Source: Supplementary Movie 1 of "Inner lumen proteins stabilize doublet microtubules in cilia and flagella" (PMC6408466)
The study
The authors work with the green alga Chlamydomonas, a single cell that swims with flagella. They study two little-known flagellar proteins, FAP45 and FAP52, using mutant strains that lack one or both, and ask what these proteins do in the axoneme, the microtubule core of the flagellum.

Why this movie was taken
It is part of the basic description of how the mutants move. Live cells swim in ordinary TAP culture medium. Four labelled panels, one strain each: wild type (top left), fap45 (top right), fap52 (bottom left) and the double mutant fap45fap52 (bottom right). There is no fluorescent marker; cells appear bright on a dark background. The methods describe dark-field microscopy with a high-speed camera at 600 frames per second for motility assays, but do not say whether this movie was recorded or is played at that rate. The file has 297 frames; no clock or scale bar is visible in the frames supplied. The large pale round objects in some panels are not identified.

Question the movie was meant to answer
Does loss of FAP45, FAP52 or both change how the cells swim, and if so, how do the strains compare?

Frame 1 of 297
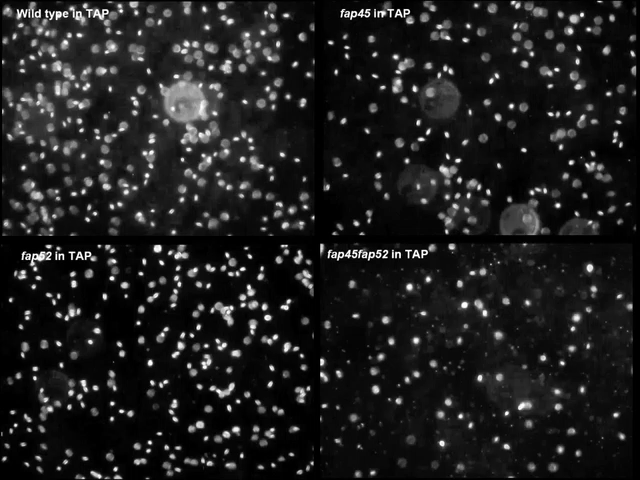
Each bright body is a single Chlamydomonas cell, made visible by the light it scatters. A wild-type cell normally pulls itself forward with two anterior flagella in a breaststroke-like beat, rotating as it goes so that its path is a helix. The motor is the axoneme: nine doublet microtubules around a central pair. Dyneins anchored on each doublet use ATP to slide the neighbouring one, and structural links and regulators turn that sliding into travelling bends. Structural work places FAP45 and FAP52 inside the B-tubule of the doublets, away from the dyneins on the outer surface. The mutants therefore test whether proteins lining the microtubule affect the beat, and whether losing both is worse than losing either, as expected if they partly cover for each other.

For now, all four strains are mostly dispersed single cells, with a few small clusters, clearest in fap52. Sharp bodies and blurred discs lie side by side, so cells probably occupy several depths of the medium. The double mutant looks sparser, but this could simply reflect how many cells were loaded and says nothing about swimming. The flagella are not resolved, and one frame cannot reveal speed, so any defect must be read from how far cell bodies travel.

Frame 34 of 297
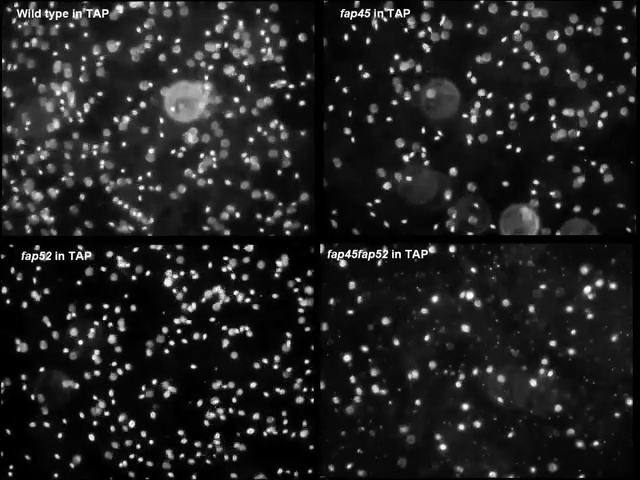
Cells of all four strains are swimming, so losing FAP45, FAP52 or both does not paralyse the flagella, unlike loss of the central pair or radial spokes in other work [PMC7005269]. Followed from one frame to the next, individual swimmers can be matched, and a speed difference is already present: the typical swimmer covers about 0.34 body lengths per frame in wild type, 0.40 in fap45, 0.39 in fap52, but only 0.26 in the double mutant. Losing one B-tubule protein therefore does not visibly slow these cells, whereas losing both does, provided the panels share frame rate and magnification. Moving bodies are similar in size in all four, which supports a shared magnification.

Some cells stay put while neighbours leave, so bulk flow cannot explain the swimming. These non-movers, probably stuck or not beating, are common in wild type, fap45 and the double mutant and rare in fap52.

The fap52 clusters noted earlier disperse and re-form, so most were passing swimmers overlapping, not adhering cells.

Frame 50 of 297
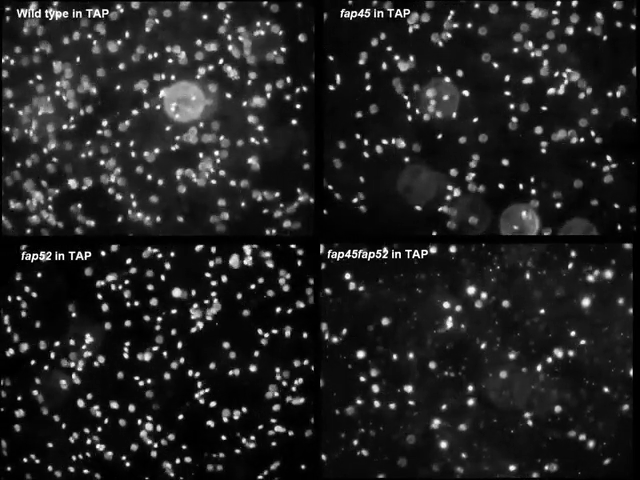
The double-mutant axonemes drive most of their cells steadily across the field, only more slowly than the other strains. At this size viscosity stops a cell almost at once when it stops beating, so displacement reports ongoing flagellar work. The typical double-mutant swimmer makes about 0.26 body lengths per frame, three to four over this interval, against 0.33 in wild type and about 0.4 in fap45 and fap52. About two thirds of the bright double-mutant cells are swimming, so the few that stay within a body length or two are not representative of the strain.

About a quarter of bright cells hardly move in the double mutant, in wild type and in fap45 alike. Such cells could be stuck or not beating and say little about the mutations; the informative change is in the swimmers' speed.

Fine specks around the double-mutant cells drift together, but by far less than a swimmer advances, so a weak flow exists and does not account for the swimming. Slower progress could mean fewer beats per second or less advance per beat.

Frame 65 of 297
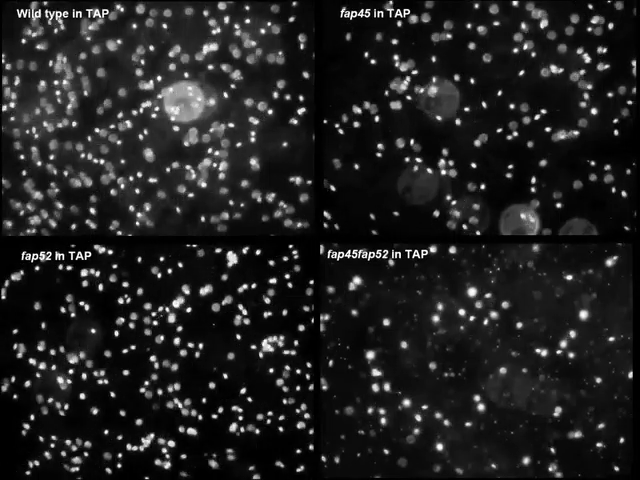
The fap45fap52 swimmers keep a moderate but consistent deficit: about 0.25 body lengths per frame, roughly three quarters of wild-type speed (0.34) and under two thirds of that in either single mutant (about 0.4). Most bright double-mutant cells still gain several body lengths, in many directions, which shared drift would not produce. A few bright ones only creep a body length or two, and about a third stay in place.

Either B-tubule protein alone thus appears enough for full swimming speed, as partial redundancy predicts. In other work, Chlamydomonas lacking FAP45 or FAP52 has less stable B-tubules [PMC6994238], and the mutants are reported to carry less of the inner-arm dynein b [PMC7606486]. A weaker doublet wall or fewer inner-arm motors could therefore reduce thrust when both proteins are gone. That link is a guess, because the beat is unseen here.

The fap52 field reshuffles fastest partly because almost all its cells swim; wild type and fap45 keep many stationary pale cells.

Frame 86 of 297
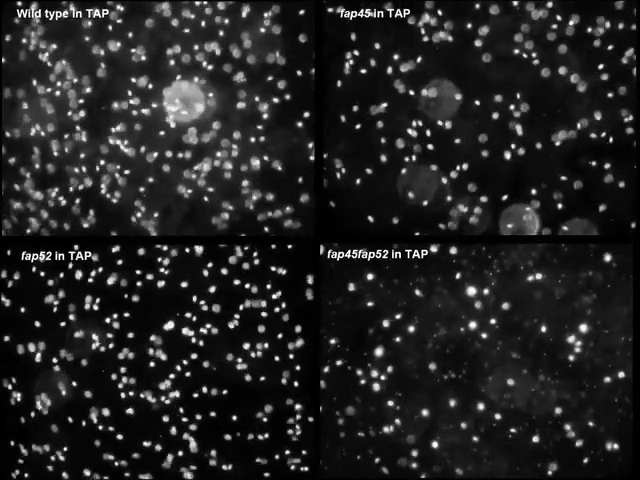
The fap45fap52 cells range from still to brisk, and the typical swimmer is slower than in the other strains. Half of the double-mutant swimmers advance between about 0.2 and 0.33 body lengths per frame, and the best reach about 0.36. Fap45 swimmers are strikingly uniform near 0.4, so even the better double-mutant cells fall short of them. The deficit is therefore a general lowering of swimming speed with cell-to-cell spread, not a small set of cripples among normal cells.

A minority creep only one or two body lengths over the interval, on differing headings, while about a third of bright cells hold station. The still cells could be stuck or not beating and should not be counted as slow swimmers; wild type keeps about as large a still fraction.

The fap52 cells redistribute everywhere, with over nine in ten moving, so their rapid regrouping reflects both high speed and the near absence of non-movers. Whether the double mutant's beat is slower or less effective per stroke remains unseen.

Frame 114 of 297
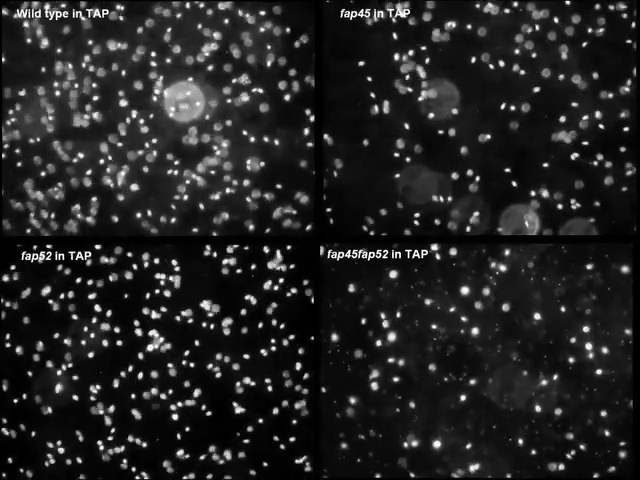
The fap45fap52 swimmers lose speed without losing direction. Their paths are long and smooth: net travel is about 97 per cent of path length over half the interval, at about 0.24 body lengths per frame, so slow progress is not caused by tumbling or circling. Fap45 cells run equally straight but at 0.41. Wild-type and fap52 cells wobble and turn more, and a few of them swim in tight loops, which are almost absent from fap45 and the double mutant.

In other work, Chlamydomonas with a single flagellum rotates [PMC12053360]. Straight runs therefore suggest that the double mutant's two flagella still pull in reasonable balance, each stroke or each second yielding less thrust. That inference is indirect, because the flagella are unresolved.

A minority of bright double-mutant cells creep only two or three body lengths across the whole interval, and several stay fixed. The fap52 files and knots break up within a few frames as swimmers cross. The contrast still fits partial redundancy, provided all panels share one frame rate.

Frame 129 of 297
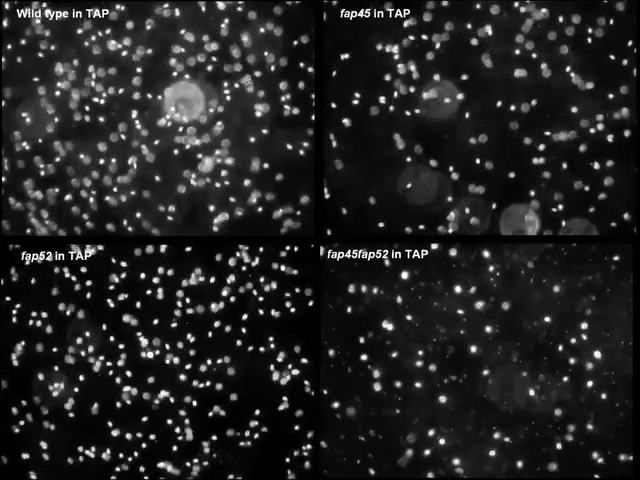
The fap45fap52 axonemes generate usable thrust, but its size differs from cell to cell. Among double-mutant swimmers the middle half spans about 0.18 to 0.30 body lengths per frame, whereas fap45 swimmers cluster between 0.38 and 0.42. One bright double-mutant cell gains one to two body lengths while others cross four or more and about a quarter stay in place. Two cells have joined a neighbour that has not moved, forming a short row; swimmers arriving from elsewhere in the field can account for it.

Both proteins are missing from every cell of this strain, so the variation among its swimmers probably reflects how well each cell's flagella cope with the loss, or swimming partly along the viewing axis. Wild-type swimmers also vary widely, so spread alone is not a mutant trait; the lower typical speed is.

The slower swimming appears in ordinary TAP, without added viscous load. The fap52 and fap45 cells keep moving at about 0.4 body lengths per frame, which still fits partial redundancy.

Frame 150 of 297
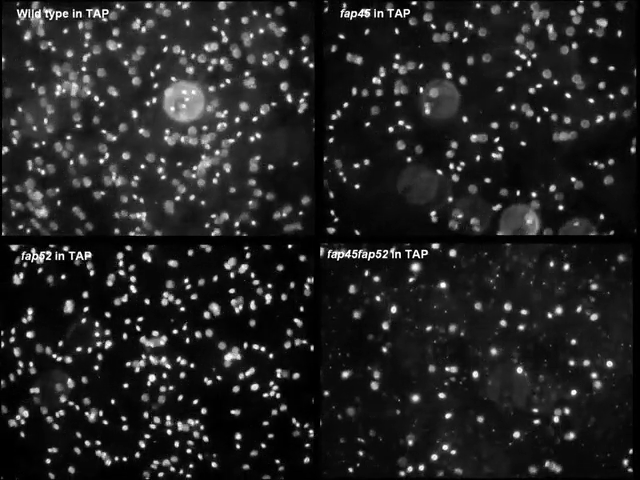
The fap45fap52 flagella keep up directed propulsion at a lower speed, about 0.23 body lengths per frame against 0.33 in wild type, 0.40 in fap45 and 0.37 in fap52. Most bright double-mutant cells swim, commonly covering four or five body lengths in this interval, so the creepers are the slow tail. One of these, near the far edge of its field, gains only about two and a half body lengths on a steady course, and a close pair does not move at all.

The other two members of the earlier row have left their fixed neighbour, so they were passing rather than settling, although movement in depth could contribute.

The fap52 cells form a loose central gathering that keeps rearranging as swimmers cross. Small wild-type cells pass over the large round object and small fap45 cells pass their fixed pale row. The ordering of speeds is unchanged, which favours a propulsion deficit that appears only when both proteins are missing. Beat frequency and waveform remain undistinguished.

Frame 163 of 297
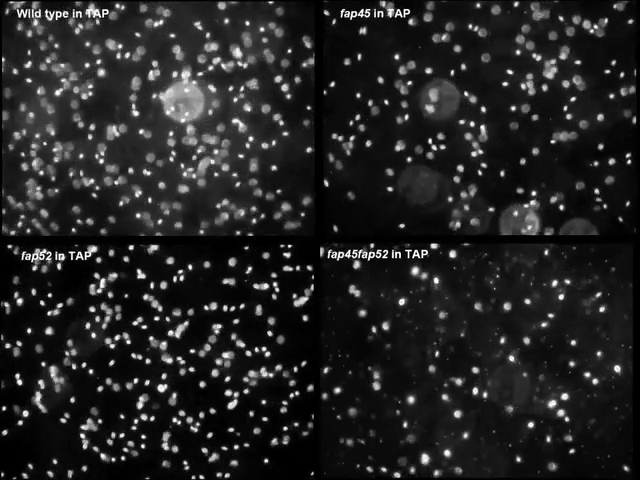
The fap45fap52 swimmers remain about a third slower than the others, at 0.23 body lengths per frame against 0.37 to 0.41. Their typical gain here is about three body lengths, and the fastest make nearly five, so this is reduced speed rather than near-arrest. The bright cell near the far edge keeps its course but gains only about one and a half body lengths, and about a quarter of bright cells stay in place. Headings differ between neighbours, which drift would not produce.

Several double-mutant cells end closer together beside the faint large object, so slower swimming still brings cells into new groupings.

The fap52 central gathering is gone within a few frames, and cells then collect along the faint object at the side of their field. Swimming Chlamydomonas often skirt curved obstacles in other work, but overlap in depth could look the same. Wild-type and fap45 swimmers reshuffle around their stationary pale cells. One B-tubule protein still appears sufficient for normal swimming speed.

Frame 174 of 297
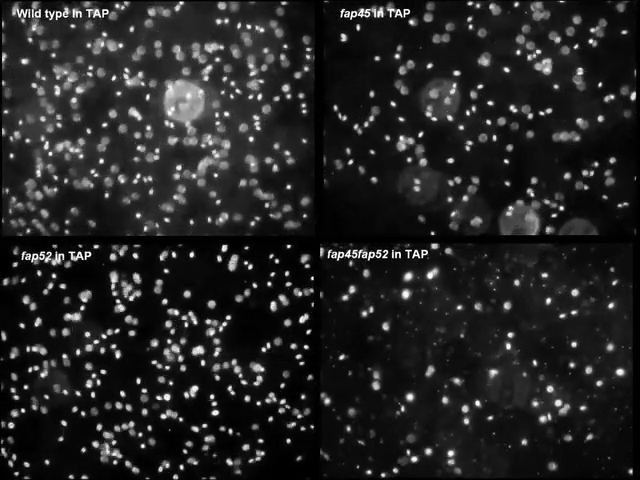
The fap45fap52 flagella move well over half of the bright cells, typically by two to three body lengths in this short interval, on different headings. That is about 0.23 body lengths per frame, against 0.33 in wild type, 0.41 in fap45 and 0.39 in fap52. The bright cell near the far edge gains less than a body length, and the close pair and several other bright cells remain in place, so swimmers and non-movers are mixed.

The fap52 cells leave the faint object at the side of their field within a few frames and gather elsewhere. That weakens the earlier suggestion that they skirt it; passing traffic or overlap in depth is enough. One bright fap52 cell creeps while its neighbours scatter, so slow cells are not unique to the double mutant. What separates the strains is the speed of the typical swimmer, not the existence of slow ones.

Small wild-type and fap45 cells keep redistributing past fixed pale ones. Partial redundancy still fits, but nothing here separates a slower beat from a weaker stroke.

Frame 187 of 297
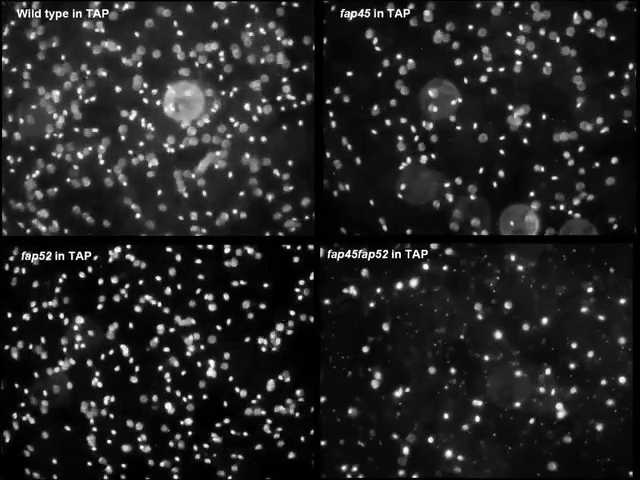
The fap45fap52 flagella sustain steady headway at about 0.23 body lengths per frame, roughly two thirds of wild-type speed in this interval. Most bright double-mutant cells gain two to five body lengths; the cell near the far edge is a slow outlier, advancing only about one and a half, and the close pair keeps its place.

Two pale fap52 cells, one over the faint object at the side, also remain fixed, so non-moving cells occur in every strain, probably stuck or not beating. About a quarter of bright cells are still in the double mutant and also in wild type, and about a fifth in fap45, so stillness cannot define the mutant defect. Only fap52 has few non-movers, which may reflect how that sample was grown or mounted rather than the missing protein.

Small fap45 cells assemble a new loose group away from their fixed pale row, and wild-type swimmers reshuffle around a persistent pale chain. Fap45 and fap52 swimmers stay at or above wild-type speed, so partial redundancy still fits.

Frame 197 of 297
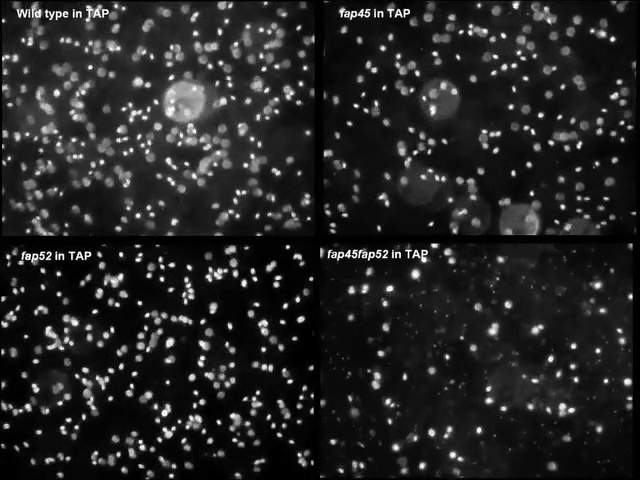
The fap45fap52 flagella drive most bright cells about two body lengths in this short interval, a rate of 0.23 per frame against 0.33 to 0.40 in the other strains. A few bright cells manage only about one body length, and the close pair and several others hold position. A row takes shape beside the faint object from cells that swim in to join others nearby, though some may have risen into focus.

The fap52 cells keep trading places at about 0.37 body lengths per frame. One tight group holds together for several frames before loosening, and a short file lasts briefly nearby, as expected where fast swimmers cross in a crowded field. A pale mid-field fap52 cell stays almost still throughout.

The loose fap45 group seen before has scattered while the pale row remains, and small wild-type cells reshuffle around their pale chain. The speed gap is steady rather than growing, so nothing suggests that double-mutant flagella fail progressively. It favours partial redundancy without separating beat frequency from stroke effectiveness.

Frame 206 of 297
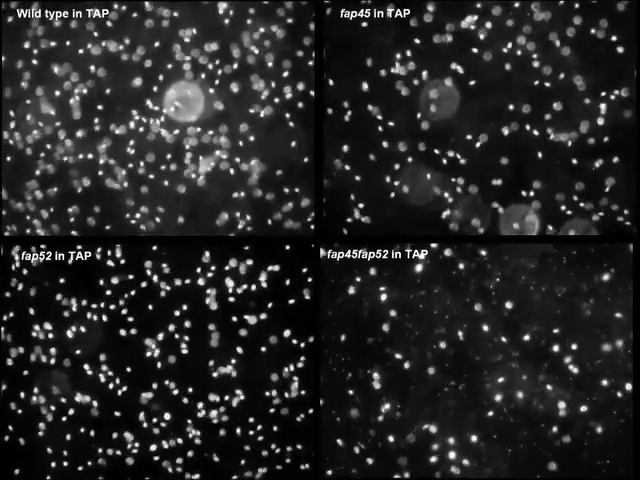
The fap45fap52 flagella keep most bright cells moving: the row beside the faint object breaks up as its members swim on, leaving a close pair that does not move, so the row was mostly passing traffic. A small group gathers near the edge of the field in the same way. The typical swimmer gains about two body lengths in these few frames, 0.23 per frame, while the other strains make 0.32 to 0.41. About a quarter of bright double-mutant cells keep their places, much as in wild type.

The fap52 cells form a file that lasts only a few frames, while a mid-field knot loosens more slowly. One sharp, bright fap52 cell moves only about a body length, so brightness does not identify a fast swimmer.

Small wild-type cells mostly clear the round object, and fap45 swimmers regroup around their fixed pale row. The double mutant's deficit is graded from cell to cell and sits on top of a still fraction shared with wild type. Partial redundancy remains plausible.

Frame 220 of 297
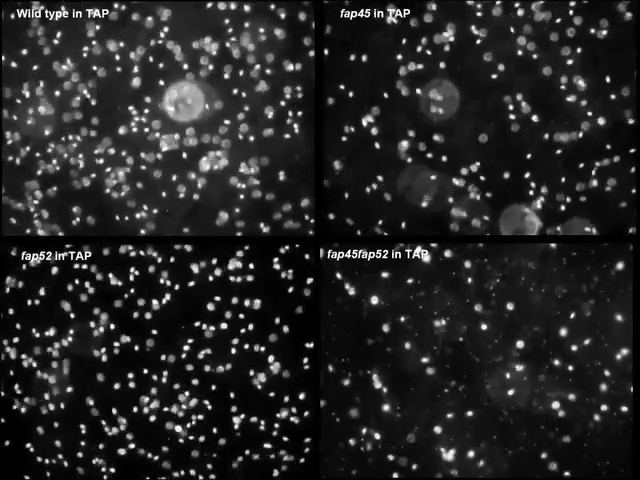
The fap45fap52 swimmers travel about 0.23 body lengths per frame, and several converge on one bright cell that barely moves, building a tight clump near the edge of the field that holds over several frames. Encounters like this last longer when cells swim slowly; overlap in depth or brief adhesion could look similar. Elsewhere in the field most bright double-mutant cells cover two to five body lengths, while about a quarter keep their places.

The fap52 swimmers again break up files and knots within a few frames, but one bright, ring-like cell creeps only about two body lengths on a nearly constant heading, and a pale mid-field cell stays fixed. This creeper may be a weak beater, or may be swimming largely along the viewing axis. It shows that slow, steady progress is possible with FAP45 present, so the double-mutant defect must be judged from the typical swimmer, which is slower than in any other strain.

Small wild-type and fap45 cells keep redistributing around pale ones. Partial redundancy remains plausible.

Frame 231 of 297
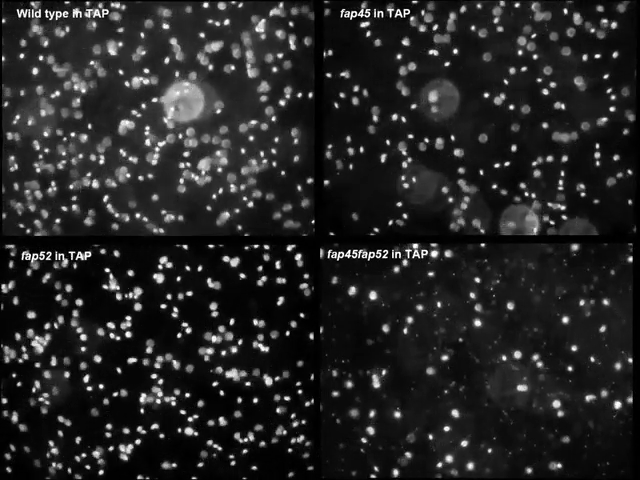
The fap45fap52 cells in the tight bright clump swim apart: the visitors leave one by one and come to lie a few body lengths from each other, while the bright central cell stays where it was. Swimmers meeting beside a stationary cell therefore explain the clump better than lasting adhesion, although separation in depth may contribute. Double-mutant swimmers typically gain two to three body lengths in this interval, 0.25 per frame, against 0.35 in wild type and about 0.4 in the single mutants, so such dispersal is expected to be somewhat slower than in fap52.

The fap52 ring-like cell keeps creeping on the same heading, about one to two body lengths, beside a fixed pale cell, while swimmers around it scatter and a short row forms. Its sustained course favours weak propulsion over random jostling.

Small fap45 cells line up in short files near the fixed pale row, and wild-type cells form a loose arc; both probably reflect passing swimmers. Partial redundancy still fits, with beat frequency and waveform unresolved.

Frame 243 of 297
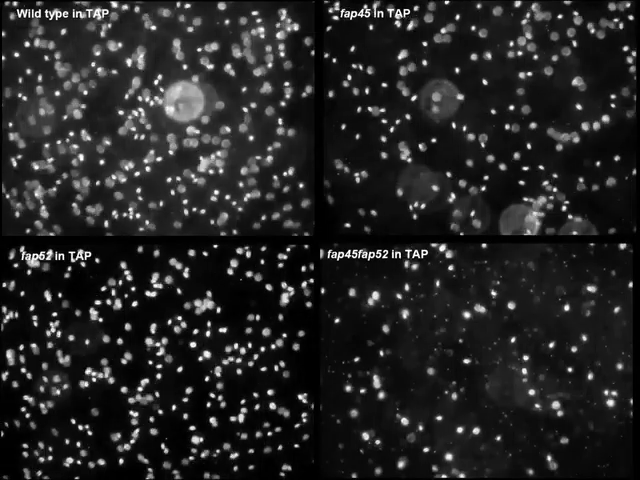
The fap45fap52 flagella keep producing directed runs at about 0.25 body lengths per frame, so neither recovery nor further decline is evident. Most bright double-mutant cells gain two to four body lengths on different headings, as self-propulsion predicts and shared drift does not. About a quarter, including a close pair beside the faint large object, stay almost exactly in place and may be stuck or not beating. A similar share of wild-type cells is still.

Among fap52 cells, a bright diagonal file assembles and breaks up within a few frames, a lower knot loosens more gradually, and a new group gathers higher in the field. The ring-like creeper continues for about another body length on its old heading, beside the same fixed pale cell. Its persistence suggests a weak beater, but swimming partly along the viewing axis remains possible.

The fap45 files have scattered and small cells now collect over a large round object, while the wild-type arc has dissolved. Wild type (0.31), fap52 (0.37) and fap45 (0.40) all outpace the double mutant, which still favours partial redundancy.

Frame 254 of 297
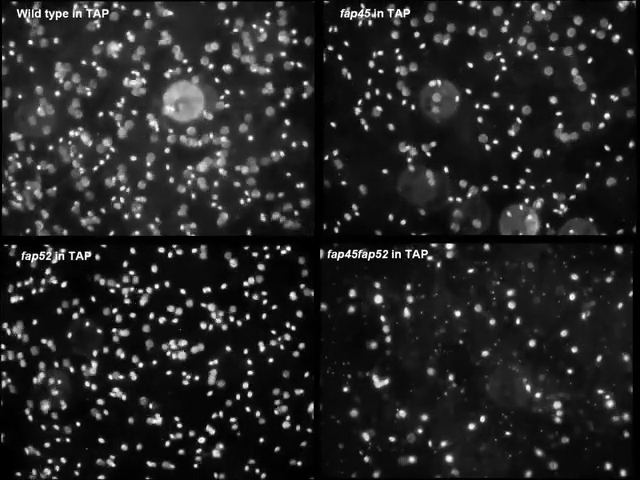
The fap45fap52 flagella carry most bright cells two to four body lengths, at about 0.25 per frame, and this traffic builds new groups. A loose file assembles on the label side of the double-mutant field beside a bright slow cell. Below it, swimmers arrive next to the long-stationary close pair and turn it into a V-shaped clump. Stationary cells thus act as landmarks that make passing swimmers look like clusters, although overlap in depth could look the same. About a quarter of bright cells hold position.

The fap52 swimmers string out from the faint side object and scatter within a few frames; their higher knot stretches and dissolves, while a central one tightens and then spreads.

The fap45 gathering over the large round object disperses, leaving two cells fixed over another, and small wild-type cells briefly crowd beside their round object, then thin out. The wild-type lead over the double mutant is smaller than that of the single mutants (0.31 against 0.25, with 0.40 and 0.38), so losing one protein costs no speed here. Partial redundancy still fits.

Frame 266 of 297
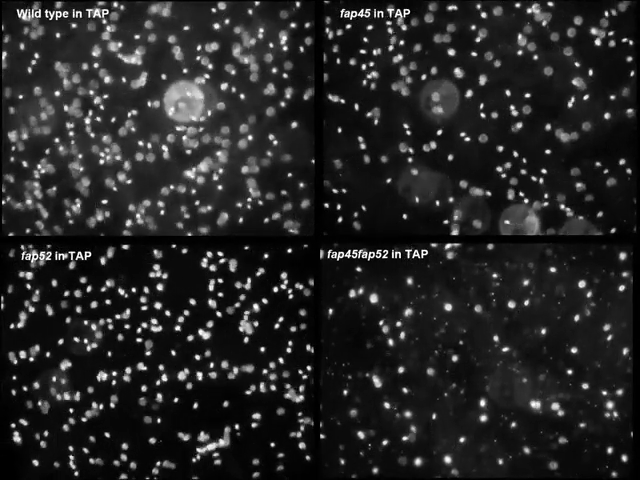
The fap45fap52 swimmers pass through their groupings and move on: the V-shaped clump thins back to its stationary pair, and the loose file beside the bright slow cell opens up, so these were meetings rather than adhesion. Typical double-mutant swimmers gain about three body lengths at 0.25 per frame, on different headings, while about a quarter of bright cells keep their places. Two swimmers also come together below the faint object beside another fixed pair.

The fap52 swimmers' central knot disperses and a band of cells briefly strings across mid-field. Lower down, however, a dense fap52 knot assembles and persists for much of the interval, stretching into a diagonal file. Grouping time is therefore a poor proxy for speed, because new arrivals can replace departing cells. The ring-like creeper was last clear near this knot and cannot be followed through it.

Sharp wild-type cells gather over their round object, and fap45 swimmers pass the two fixed cells on theirs. Travel of single cells still puts the double mutant slowest, as partial redundancy predicts.

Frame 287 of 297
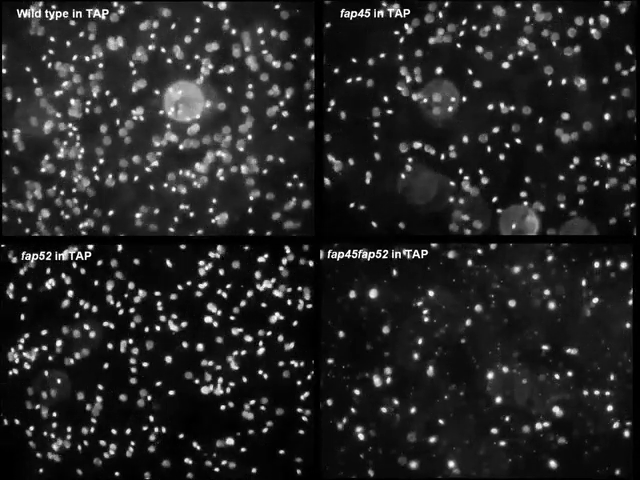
The fap45fap52 flagella keep most bright cells swimming: over this longer interval the typical swimmer gains about five body lengths and the fastest nearly eight, at about 0.25 per frame on straight courses. At least half a dozen bright cells, scattered from beneath the label to the lower edge, end within about a body length of where they began; these could be stuck or not beating, so only the movers inform thrust. A short row appears to one side of the faint object and cells gather beside the fixed pair at its other edge, as swimmers meet or rise into focus.

The dense fap52 knot breaks apart in the first half of the interval, supporting traffic rather than adhesion. A compact mid-field knot then forms and loosens, while the fixed pale fap52 cell holds position. Small fap45 cells surround the two fixed on their round object, and wild-type swimmers reshuffle.

The ordering is as before, with wild type at 0.33 body lengths per frame and both single mutants near 0.4. Partial redundancy fits; beat frequency and stroke effectiveness remain unresolved.

